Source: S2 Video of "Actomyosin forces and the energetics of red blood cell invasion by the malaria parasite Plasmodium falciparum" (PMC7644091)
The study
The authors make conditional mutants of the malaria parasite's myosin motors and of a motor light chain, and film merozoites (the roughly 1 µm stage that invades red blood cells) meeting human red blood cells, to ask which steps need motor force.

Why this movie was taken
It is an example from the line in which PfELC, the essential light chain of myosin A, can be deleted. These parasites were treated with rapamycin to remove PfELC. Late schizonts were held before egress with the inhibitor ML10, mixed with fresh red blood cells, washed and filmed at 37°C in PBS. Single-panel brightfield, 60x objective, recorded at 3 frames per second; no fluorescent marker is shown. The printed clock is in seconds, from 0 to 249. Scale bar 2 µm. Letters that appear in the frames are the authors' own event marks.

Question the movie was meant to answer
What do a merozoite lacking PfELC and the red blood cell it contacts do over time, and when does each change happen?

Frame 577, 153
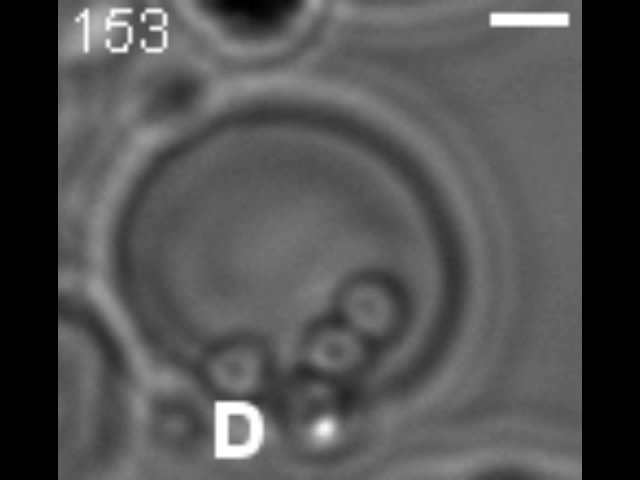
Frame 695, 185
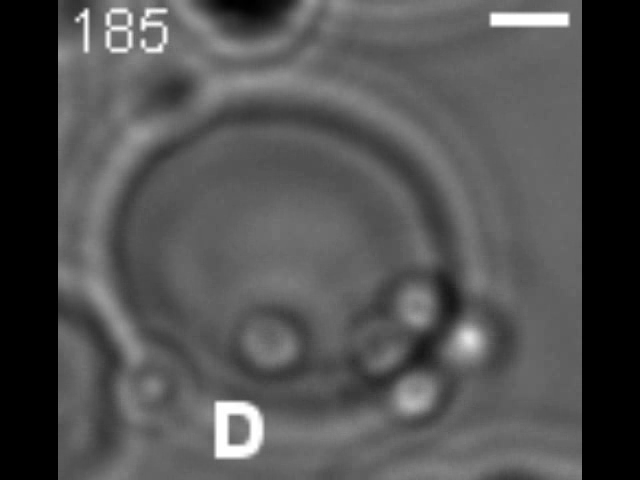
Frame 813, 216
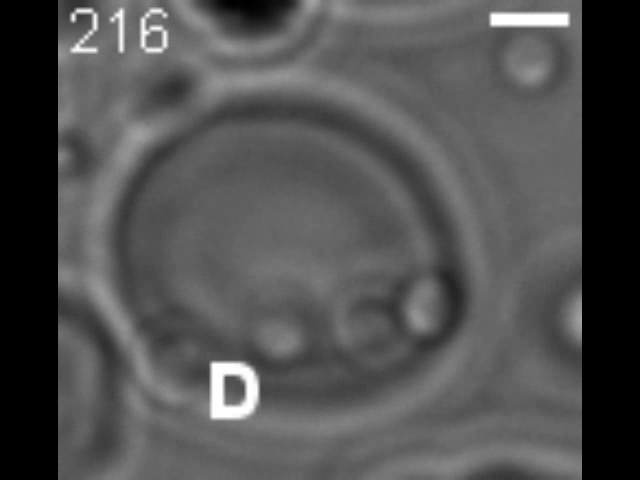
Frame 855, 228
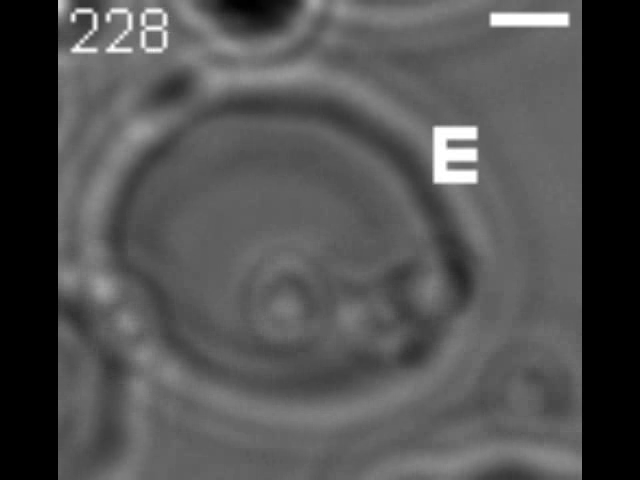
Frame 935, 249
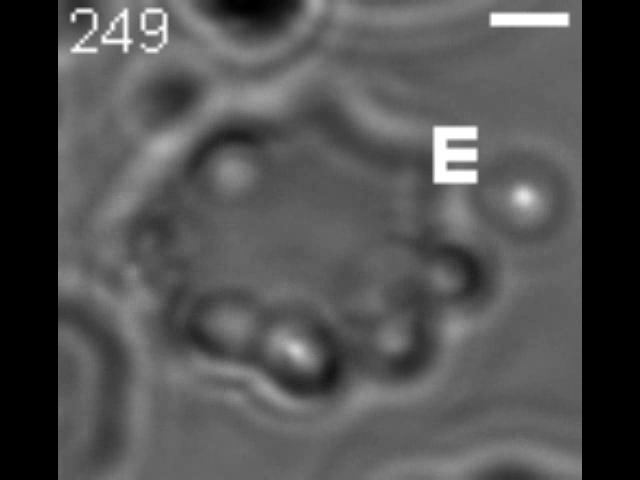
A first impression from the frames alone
Echinocytosis first shows beside a quiet lodged merozoite, away from the lower-left bout site. The A and most of the D period are associated with the lower-left contact. The puckered corner marked E at 228 forms instead beside a right-rim merozoite that had stayed in place from about 184 to 216 without large bouts. If that parasite triggered the response, strong movement and secretion were uncoupled between parasites, and the 221 s from A to E is not the latency of a single parasite. In earlier work, echinocytosis occurs without entry and probably follows rhoptry discharge. The trigger here is inferred. The first visible buckle could also be only the mechanically weakest place in a response started elsewhere.

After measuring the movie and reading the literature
Red cell first crumples beside an unmarked parasite
In one film of a red blood cell touched by at least four malaria parasites, the crumpling is first measurable beside a parasite the authors did not mark, about 4 seconds before the left side, but the spot by the marked parasite could not be timed and the place where crumpling starts does not tell which parasite caused it.

What could not be tested comes first. The film has no secretion or calcium signal, so which parasite set off the crumpling is unknown. The outline beside the marked lower-left parasite could not be timed, because that parasite's own bouts make it noisy.

What is seen, in one cell and one event: of the six outline sectors that could be timed, the right rim changes first, at 226.6 s, before the E is printed. Lower right follows at 227.7 s, the left rim at 230.9 s and the top at 238.3 s. Whole-cell movement was removed, and a neighbouring cell kept its contrast, though it drifted sideways by a few pixels. Two results limit this. Small bright beads appear along the lower-left rim from about 220 s, earlier than the right-rim onset. And the right sector includes the lodged parasite itself, so some of the early change may be the parasite shifting.

The word 'quiet' holds only until about 219 s. By eye the right-rim parasite stays in place from about 182 s. At about 220 s its bright centre and dark edge fade in one kept frame step, while the whole host shifts during the last lower-left bout. Tilt, height, or a real change in parasite or membrane would all look like this.

Does the first corner point to the trigger? In 1 of 4 comparison films it lies near the entering parasite (S3). S1 crumples on the far side too, S5 first on the left with entry near the centre, and S4 first at top and bottom, although it later folds most beside a lodged parasite. These were judged by eye. I favour a host-wide change that shows first where the edge is already bent (55%, inferred; no mechanics measured). A trigger at the right gets 20%, an unseen start at the lower left 20%.

Fig 5D shows this cell with the arrow on the lower-left parasite, attachment at 209 s and echinocytosis at 247 s. The authors therefore assign the event there, and the figure does not use the 221 s interval. No passage I read treats the onset site. I did not open Fig 4 as an image.

The nearest paper opened, PMC8206130, already shows echinocytosis after a calcium flux without entry. What is left is a caution from one cell: with several parasites attached, deformation and echinocytosis need not belong to the same one. A host calcium dye would test it.

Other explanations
1. Local trigger: the right-rim merozoite, or its immediate neighbour, discharged and the response spread from there (about 20%). For: nearest to the first timed buckle; abrupt change at 220 s; S3 starts near its entry site. Against: the change coincides with a whole-host shift; 3 of 4 other films do not begin only at the marked parasite. 2. The lower-left merozoite triggered and the response began there, unseen by the tracing (about 20%). For: last bout 215-222 s just before E, rim beads from about 220 s, the authors' arrow. Against: left rim is about 4 s later than the right; lower-left sector could not be timed. Movement itself is no evidence of secretion. 3. Artefact of drift, focus or label (about 5%). Against: neighbour contrast stable, translation removed, onset before the label. Horizontal drift of a few px is the point in its favour. These are about where the response began; under the best explanation the trigger may be any of the attached parasites.

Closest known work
Nearest: PMC8206130 (opened in passages). Same: echinocytosis follows a punctate calcium flux after a variable delay, with or without entry (R1 peptide, cytochalasin D). Differs: no comparison of first-buckle site among several merozoites in the passages read. PMC4344246 (opened in passages): deformation and echinocytosis scored under ligand block; no site analysis in passages read. PMC10393984 (opened in passages): rhoptry contents or altered host homeostasis given as trigger. PMC6033891 (opened, no match). PMC6030552 (not opened, listed): GAP45 motor deletion. Left as new: one timed example of the first corner lying away from the annotated parasite on a host with several parasites.

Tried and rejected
Raw radial displacement rejected as an onset measure, since the host shifts about 5 px from 219 s and most sectors move; harmonics removed instead. A first path run with transposed axes failed. Lower-left and bottom onsets: not obtained. Whole-field focus jump, duplicate frames and the E label rejected as causes of the right-rim onset. First-buckle site as a pointer to the trigger: not supported by S1, S4, S5; S3 goes the other way. Not done: outlines in the other movies; tracking each merozoite's identity through the crowded 50-180 s; masking the lodged merozoite from the right sector; Fig 4 image.

